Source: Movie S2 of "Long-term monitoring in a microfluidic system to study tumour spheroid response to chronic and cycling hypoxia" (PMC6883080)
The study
The authors grow MCF-7 human breast tumour cells into spheroids inside alginate hydrogel beads containing collagen I and Matrigel, hold the beads in C-shaped traps in a microfluidic chip that controls oxygen, and film them under constant or cycling oxygen.

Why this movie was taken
It lets small spheroids and the alginate beads around them be compared in the same device during a cycling oxygen profile. Brightfield, no fluorescent marker or drug. Three trap positions are shown side by side, imaged a few seconds apart. Top right of each panel: gaseous oxygen supplied to the chip (apparently in %). Bottom right: acquisition time (apparently h:min:s), from 0 to about 9 h over 35 frames, so about 16 min apart on average. All gases contain 5% CO2; the chip is at 37 °C with flowing medium. The exact oxygen profile of this clip is not stated in the caption; read it from the labels. No scale bar.

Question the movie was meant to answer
Does the size of the spheroids, or of the beads around them, change as the supplied oxygen changes, and if so when?

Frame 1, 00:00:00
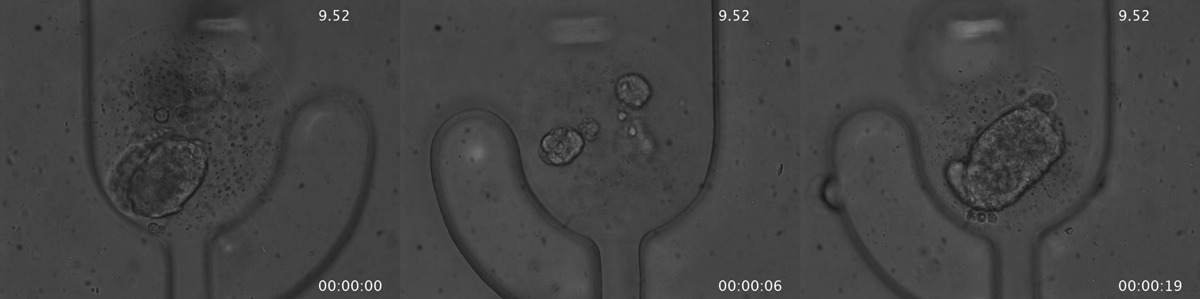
MCF-7 cells are epithelial breast tumour cells that hold together through E-cadherin junctions, so when they divide in a soft alginate, collagen I and Matrigel bead they build compact clusters rather than scattering. Oxygen reaches them only by diffusion, from the chip's gas supply through medium and gel, while every cell respires. The inside of a large spheroid should therefore sit at lower oxygen than its rim, and small spheroids should be more uniform. In tumour cells generally, falling oxygen stabilises HIF-1α, shifts metabolism toward glycolysis and acid production, and can alter ion transport and hence cell volume. The experiment asks whether the spheroids, or the gel around them, change size as oxygen cycles.

At the start the supply reads 9.52, so the cells are probably not severely hypoxic, though pericellular oxygen is not measured. The three traps offer a range of sizes: a large, elongated, many-celled spheroid with small side lobes; a compact one beside the trap wall, overlapped by a second lobe; and two clusters about three times as wide as the rounded single cells, so perhaps twenty or so cells each. Their continuous, sharp outlines suggest intact cohesion. A few rounded single cells lie by the two larger spheroids. Fine granules around those spheroids are probably matrix or cell debris in the bead, whose nearly transparent gel leaves only faint stretches of its edge visible.

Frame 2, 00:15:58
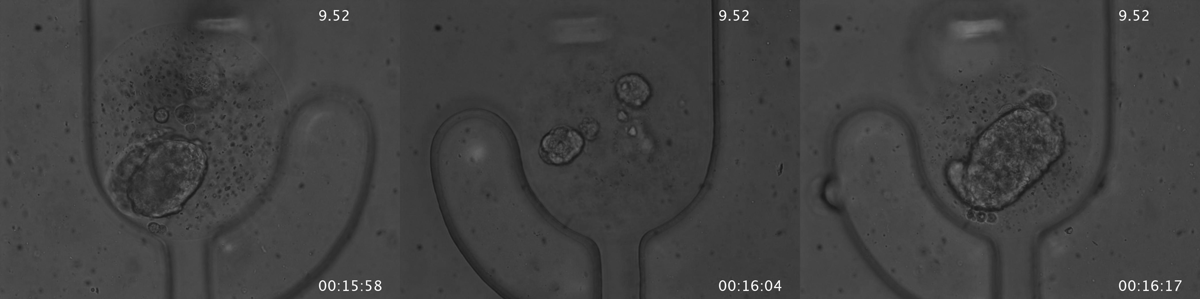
The spheroids hold their size and shape over these first 16 minutes while the supply stays at 9.52, so this interval gives a baseline under steady oxygen. In the smaller cluster nearest the trap wall, the same lobed outline and the same bulging cells persist, with only slight changes in internal texture that could be small cell movements or a small focus difference. The two larger spheroids keep their side lobes, and the rounded single cells stay beside them, so cohesion looks intact and the gel appears to hold everything in place.

This stability is expected: MCF-7 cells typically take a day or more to double, so growth over a quarter of an hour would change a spheroid's diameter by well under one percent. A clear size change within one or two later frames would therefore point to cell volume, tissue tension or gel swelling rather than proliferation. The granules around the larger spheroids also keep their positions, giving no sign that the surrounding gel has swollen or shrunk.

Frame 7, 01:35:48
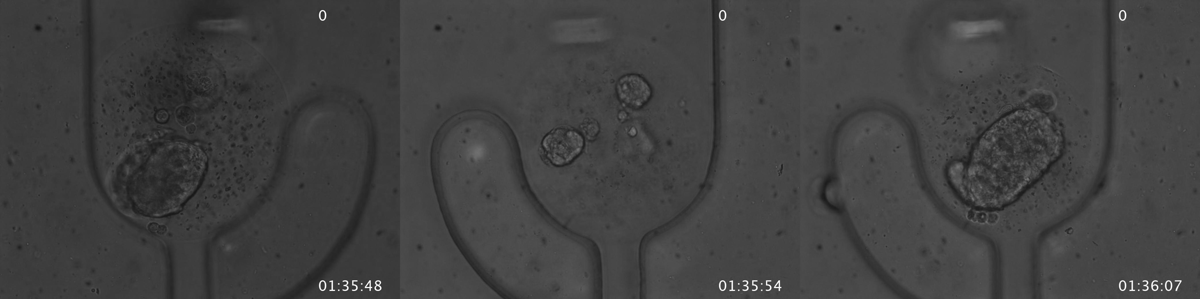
The spheroids meet their first loss of supplied oxygen without a visible change in size: the supply drops from 9.52 to 0 between about 01:04 and 01:20, so by now they have had roughly 16 to 32 minutes of anoxic gas. The large spheroids keep their outlines, side lobes and attached rounded cells, and the granules stay in place, so neither tissue nor gel shows clear shrinkage or swelling. The smaller clusters also hold their size, with at most subtle shifts in cell bulges. The overall darkening around the wall-side spheroid reflects illumination, not denser tissue.

Oxygen around the cells probably lags the gas while chip, medium and gel equilibrate, and respiration then uses up what remains. In other tumour cells, HIF-1α accumulates within minutes to an hour, but its target genes act over hours, while glycolysis can sustain ATP and ion pumping. Intact volume therefore does not rule out a metabolic response, and a delayed size change remains possible.

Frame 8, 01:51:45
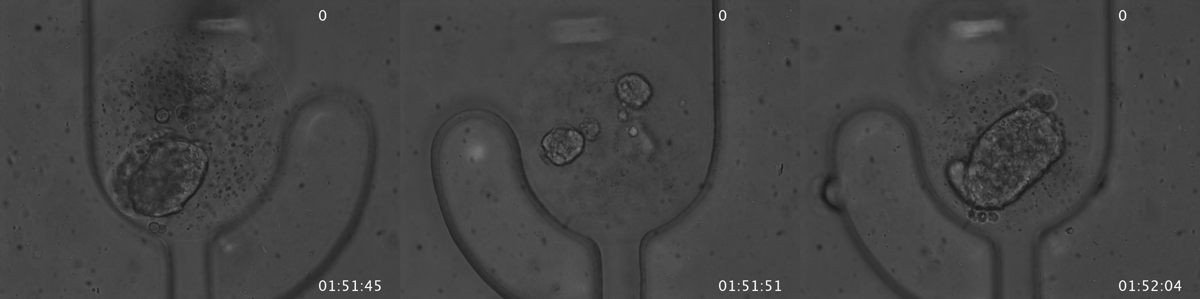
The spheroids keep their size through a further 16 minutes of oxygen-free supply, now about 32 to 48 minutes in total. The wall-side spheroid keeps the same outline, overlapping lobe and spacing from the trap wall, and the rounded cells beneath it have not moved. Small differences in texture where the lobe meets the main mass could be cell shuffling or focus. The large elongated spheroid and both small clusters also hold their contours, and the granules in the gel stay in place, giving no sign of swelling or contraction. The earlier darkening has reversed without any change in the tissue, which supports reading it as illumination.

Rapid failure of ion pumping would be expected to make cells swell or bleb, and neither is evident. MCF-7 cells are strongly glycolytic, so they are probably maintaining ATP and volume without much respiration, although residual oxygen in the chip and gel could also be delaying the stress.

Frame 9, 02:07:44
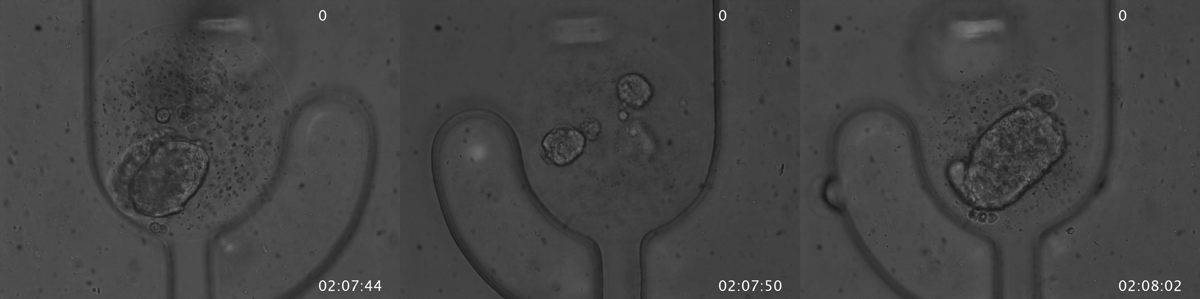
The spheroids still hold close to their oxygenated size after roughly 48 to 64 minutes of oxygen-free supply. The small cluster nearest the trap wall keeps the same diameter and bulging cells, while its internal texture has changed. This could reflect cells shifting against one another within a stable outline, although a small focus change would look similar. The two larger spheroids keep their overall contours and side lobes, within about one percent of their starting area, and the granules around them show no coordinated movement that would suggest the gel is swelling or contracting.

The two small bright bodies just below the upper cluster stay in place, but both lose brightness, and the lower one now looks lobed. They may be single cells or fragments changing their refractive state, or slipping slightly out of focus; neither has been lost.

Small clusters have short diffusion paths, so they should follow the surrounding oxygen more closely than the large spheroids. The lack of size change in either argues against a rapid volume response, probably because glycolysis is so far sustaining ion pumping, but leaves slower changes untested.

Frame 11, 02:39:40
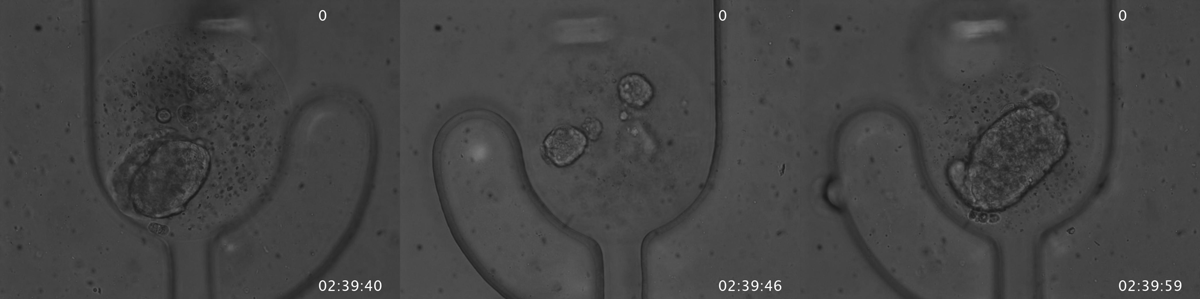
Three of the spheroids have begun to swell after roughly 80 to 96 minutes of oxygen-free supply. The elongated spheroid now covers about 4% more area than it did in oxygen and reaches farther into the gel away from the trap wall. The wall-side main mass and the cluster nearest the wall are each up by about 2%. These are small steps, but all three have risen in each of the last two intervals after an hour without growth. The upper small cluster has not clearly changed. Proliferation would be too slow, so water uptake is the likelier cause: as respiration stops, less ATP reaches the sodium pump while glycolytic lactate builds up, and both raise the osmotic load inside the cells. A starvation model of tumour spheroids attributes swelling to just such pump failure (PMC12889691, preprint), but nothing here reports ATP or ions.

The swelling cluster's interior has become smoother, with weaker cell borders, as might happen if cells fill with water, though focus can do the same. No blebbing or cell shedding is evident. The granules and the faint bead rim around the wall-side spheroid show no clear displacement, so the bead itself is not swelling.

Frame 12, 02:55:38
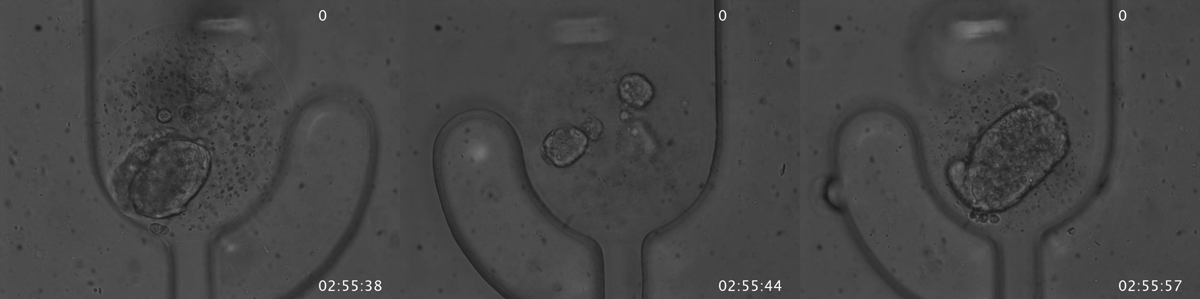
The swelling continues through roughly 96 to 112 minutes of oxygen-free supply. The elongated spheroid is now about 6% larger in area than in oxygen, the wall-side main mass about 4% and the cluster nearest the trap wall about 5%. Each step is too small to catch by eye between neighbouring frames, but all three tissues keep moving the same way. In the cluster, the margin facing away from the wall advances while the same cells remain joined, so the tissue is enlarging rather than drifting. The upper small cluster stays within about 2% of its starting area, so the response is not uniform.

A slow, steady gain over tens of minutes fits ion and water uptake with partly reduced pumping better than outright pump failure, which should also cause blebbing, and none is evident. MCF-7 cells make only about 30% of their ATP by oxidative phosphorylation even in oxygen (PMC12299498), so glycolysis probably still covers most of the cost. The granules near the spheroids and the faint bead rims have barely moved, so the gel is not swelling along with the tissue.

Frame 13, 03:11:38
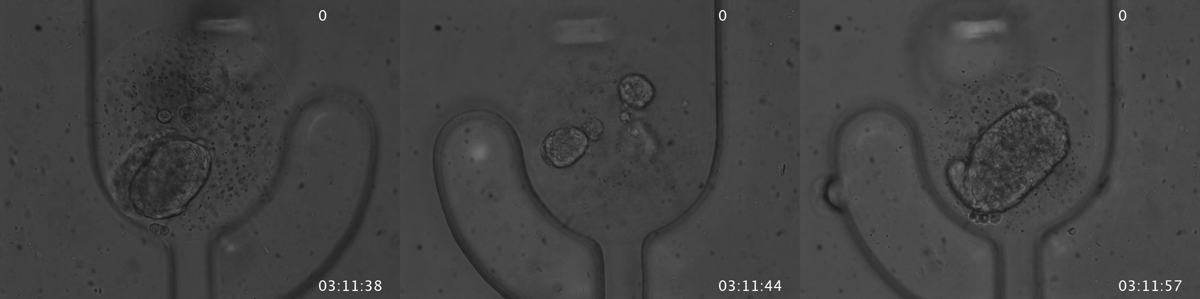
The spheroids have gone on swelling through roughly 112 to 128 minutes of oxygen-free supply. The elongated spheroid and the cluster nearest the trap wall are each about 7% larger in area than in oxygen, and the wall-side main mass about 5%. The lobe of the wall-side spheroid keeps its gap to the trap wall, so that spheroid is growing mainly on the side of its main mass that faces open gel. The elongated spheroid is widening along both its axes, which points to general enlargement rather than a change of shape alone, though its depth cannot be seen. The upper small cluster still shows no clear gain.

Outlines stay continuous and no bleb or shed cell is visible, so the junctions are carrying the expansion. Two hours without supplied oxygen has therefore altered volume control without breaking cohesion. Glycolysis, fed by glucose in the flowing medium, probably keeps the cells alive while lactate and sodium pull in water. The granules have moved very little, and the bead rims stay put, so the gel is not the source of the change.

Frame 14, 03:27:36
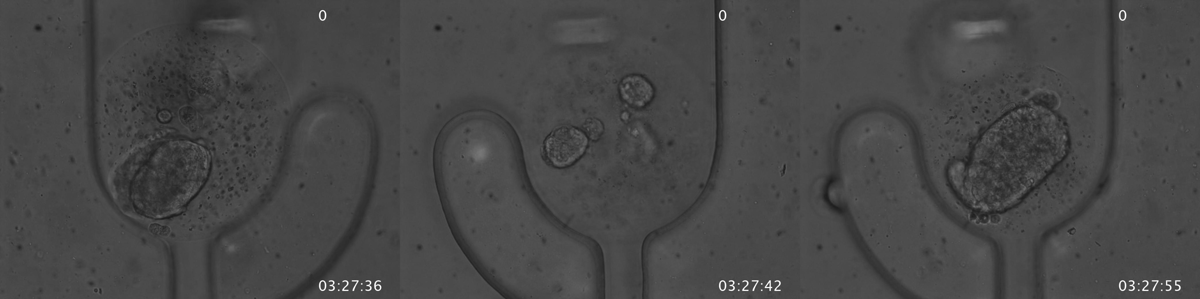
The spheroids keep enlarging through roughly 128 to 144 minutes of oxygen-free supply. The elongated spheroid is about 9% larger in area than in oxygen, and its lower margin now presses close against the three rounded cells there. The cluster nearest the trap wall is about 10% larger and the wall-side main mass about 5%, while the upper small cluster remains unchanged.

The gel beside the elongated spheroid may be starting to yield: granules lying between its free margin and the trap wall have edged outward, those closest to the tissue slightly more than those farther away. A tissue pressing into a soft gel would do this, whereas a simple focus change would not move the granules apart. The texture inside the spheroid is finer and lower in contrast than it was in oxygen, as swollen, more watery cells might look, although the tissue's thickness and focus also contribute.

The core would be the likeliest place for ATP to fail first, yet no new central darkening or breakdown appears, although brightfield would miss early injury deep in such thick tissue.

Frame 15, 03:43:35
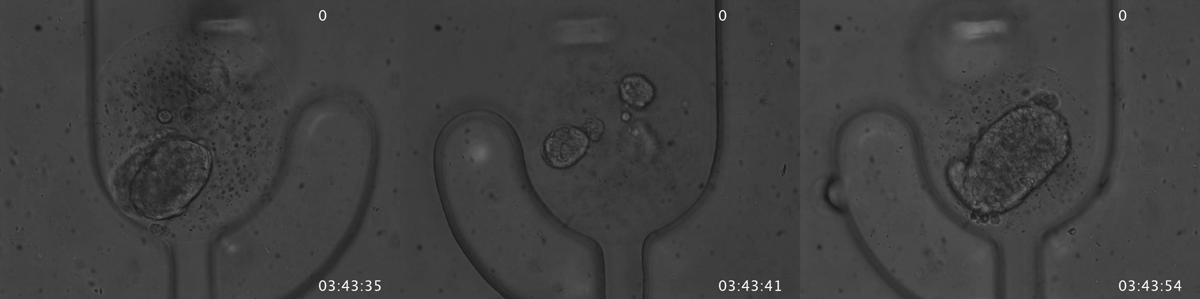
The spheroids have swollen further after roughly 144 to 160 minutes of oxygen-free supply. The cluster nearest the trap wall is now about 13% larger in outline than in oxygen, its free margin has moved out, and the borders between its cells look more distinct. Bulging edge cells that once stood out at its flank are becoming part of a smoother outline, as expected when cells swell against one another within intact junctions. The elongated spheroid is about 10% larger in area and the wall-side main mass about 7%. The upper small cluster still does not follow, although it sits in the same bead under the same supply, so the cells' own state, and not oxygen alone, must set the response.

The gain is too fast to be mainly division. MCF-7 cells doubling about once a day would add only about a tenth to their volume in this time, while an area gain of 10% implies roughly 15% in volume if depth grows in proportion. Restored oxygen would be the next informative test, because water gained through weak pumping should be reversible and growth should not.

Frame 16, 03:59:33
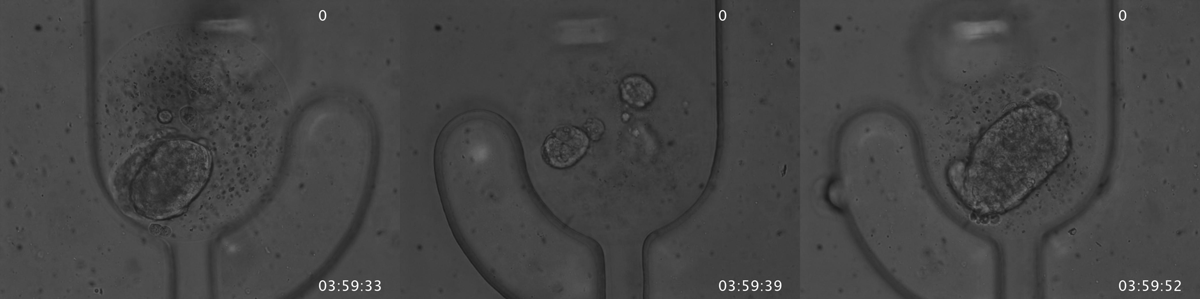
The spheroids continue to swell after roughly 160 to 176 minutes of oxygen-free supply, to about 11% more area than in oxygen for the elongated spheroid, 14% for the cluster nearest the trap wall and 9% for the wall-side main mass. The wall-side spheroid shows how the surroundings shape the response: its lobe, hemmed in by bead edge and trap wall, keeps the same gap, while the main mass expands into the free gel and against the lobe. Granules beside the elongated spheroid have shifted outward, which supports real pressure from enlarging tissue. The upper small cluster remains unchanged.

The rounded cells beneath the wall-side spheroid keep smooth edges without visible blebs, so membranes look intact. If the cells are truly oxygen-starved, HIF-driven glucose transporters and glycolytic enzymes could by now be starting to accumulate, as in other tumour cells. That would help ATP supply but also raise lactate, so it need not stop the swelling. Nothing in brightfield shows whether the programme is active.

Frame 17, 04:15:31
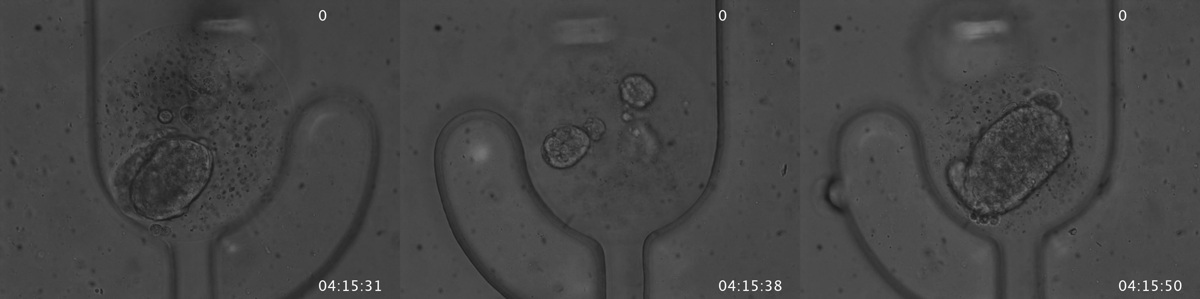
The spheroids keep gaining area through roughly 176 to 192 minutes of oxygen-free supply: about 13% above the oxygenated size for the elongated spheroid, 17% for the cluster nearest the trap wall and 11% for the wall-side main mass. The elongated spheroid's lower margin now partly covers the three rounded cells beside it. Its nearest granules have been pushed outward by well over half the distance that its margin has moved there, and more distant ones by less, so the spheroid is deforming compliant gel around it. The bead rims themselves have barely moved, so the beads are not taking up water. The rounded cells beneath the wall-side spheroid stay smooth-edged, with no visible bleb.

The gain has been nearly steady for two hours with no sign of levelling off. A diffusion lag may explain part of the early delay, but oxygen crosses a few hundred micrometres of watery gel in a minute or so, so by now the cells are probably close to anoxia unless the chip leaks. A slow imbalance between ion leak and pumping would give such a continuing rise.

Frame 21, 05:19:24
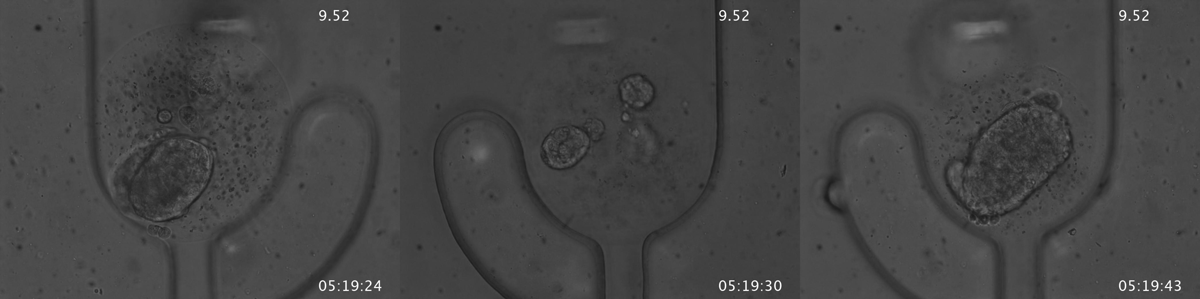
Oxygen supply returns to 9.52 between about 05:03 and 05:19, ending nearly four hours of oxygen-free gas, but the spheroids go on swelling and do not reverse at once. The elongated spheroid and the wall-side main mass are each about 17% larger in area than in oxygen, and the cluster nearest the trap wall about 24% by its outline, or less if the dim flank cell is counted from the start. The upper small cluster stays within about 2%. The elongated spheroid now overlaps much of the three rounded cells at its lower end, and the two rounded cells below the wall-side spheroid also look larger, though the second has come into clearer view.

The cluster's outline has become smooth and oval, with large, distinct cells inside, as tightly packed swollen cells would look. No blebbing or shedding is visible. Bead rims stay almost fixed, apart from a slight outward bulge beside the upper end of the elongated spheroid.

With at most 16 minutes of restored supply, oxygen may only now be reaching the cells. In other cells HIF-1α is cleared with a half-life of minutes once oxygen returns (PMC2660410), but pumping out accumulated sodium and lactate should take longer.

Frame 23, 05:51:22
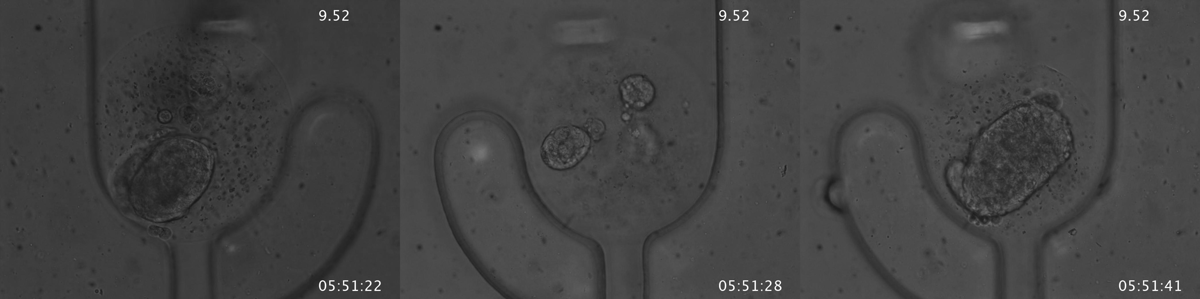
The spheroids have still not begun to shrink after roughly 32 to 48 minutes of restored supply. They are instead the largest so far, with the elongated spheroid and the wall-side main mass each about 20% above their oxygenated area and the cluster nearest the trap wall about 29% by its outline, or nearer 15% by a broader outline that counts its dim flank cell and halo. The elongated spheroid has gained about 13% in width and 11% in length, so the enlargement is general. Each step since oxygen returned matches those before it, so the cells are behaving as though still starved.

A similar delay followed oxygen withdrawal, when swelling took most of an hour to start. The chip and gel may buffer oxygen, respiring tissue may consume the first that arrives, or pumps may need time to overtake the ion load; these cannot be separated without measuring pericellular oxygen. No new blebs are visible, and the gel's granules remain pushed aside next to the elongated spheroid. The upper small cluster keeps its size. The dimming around the wall-side spheroid includes cell-free areas and is illumination.

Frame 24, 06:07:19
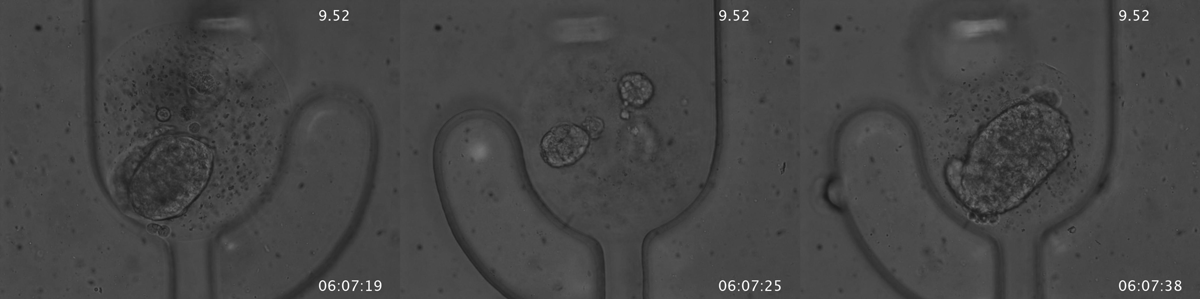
The spheroids reach a turning point after roughly 48 to 64 minutes of restored oxygen. The cluster nearest the trap wall has lost its first area, from about 29% to 26% above its oxygenated size by outline, while the elongated spheroid and the wall-side main mass have stopped growing, each at about 20%. The smaller tissue turning first would fit its shorter diffusion path and its larger surface for shedding ions, although one frame is thin evidence.

The elongated spheroid's tissue also looks suddenly coarser and more granular. All three positions shift together between these frames, so a change of focus probably contributes to the sudden part of that texture change. The lobe of the wall-side spheroid keeps its gap to the trap wall, and the main mass has not yet drawn back from it. The granules displaced beside the elongated spheroid have not returned.

If the turn is real, renewed respiration is probably restoring ATP to the sodium pump, and lactate is leaving or being oxidised, so water begins to follow salt out of the cells. The outlines remain continuous and no blebbing is visible.

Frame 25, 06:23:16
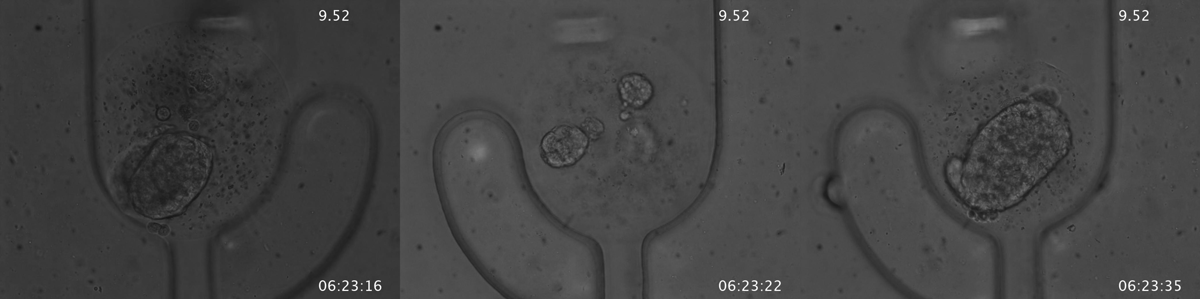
The spheroids have begun to shrink after roughly 64 to 80 minutes of restored oxygen. The cluster nearest the trap wall leads, down to about 22% above its oxygenated area by outline, and the elongated spheroid has eased to about 19%. The wall-side main mass is still close to its largest, near 20%. All remain well above their starting size, and the elongated spheroid still crowds the three rounded cells at its lower end.

Shrinkage that starts about an hour after oxygen returns argues against growth as the cause of the earlier gain, because divided cells would not disappear again without shedding, and none is visible. It fits volume recovery: pumps regaining ATP export sodium, lactate leaves, and water follows. A rise in cortical actomyosin tension, also dependent on ATP, could help squeeze the tissue.

The elongated spheroid's surface looks coarsely granular, with cells more individually outlined, as would be expected when they lose water and round against one another, though focus may contribute. The bead rims show no matching contraction; only the small bulge beside the elongated spheroid's upper end persists.

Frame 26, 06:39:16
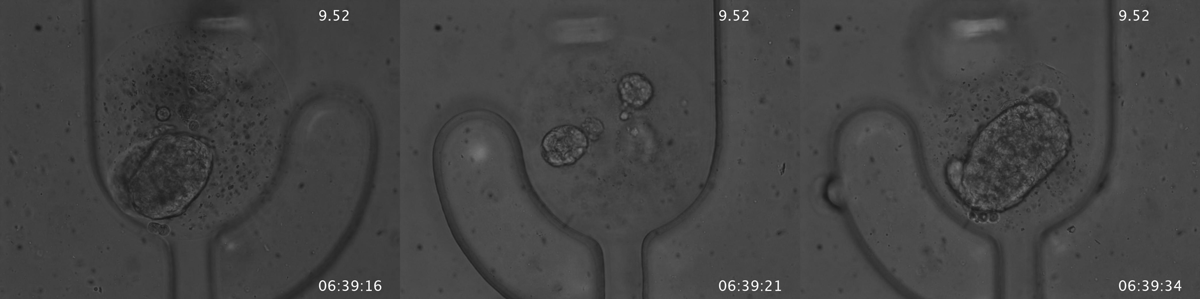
The spheroids shrink clearly through roughly 80 to 96 minutes of restored oxygen. The cluster nearest the trap wall falls from about 22% to 16% above its oxygenated area in this single interval, its fastest change so far, and the elongated spheroid from about 19% to 16%. The wall-side main mass has only just turned, to about 19%. Size therefore does not settle at a new level: the tissues are returning toward where they began, the smallest of the three fastest.

Such an order fits transport limits. A small cluster has more surface for its volume, so oxygen reaches all its cells sooner and sodium, lactate and water leave over a shorter path, while the large spheroids must recover from the outside in. Three tissues cannot establish this as a rule, and the upper small cluster, which never swelled clearly, does not fit a simple size law.

Progressive death after reoxygenation would be expected to add blebbing or loosen the margins, and neither is evident. The cluster's lower margin is becoming scalloped again as individual cells regain their bulging outlines.

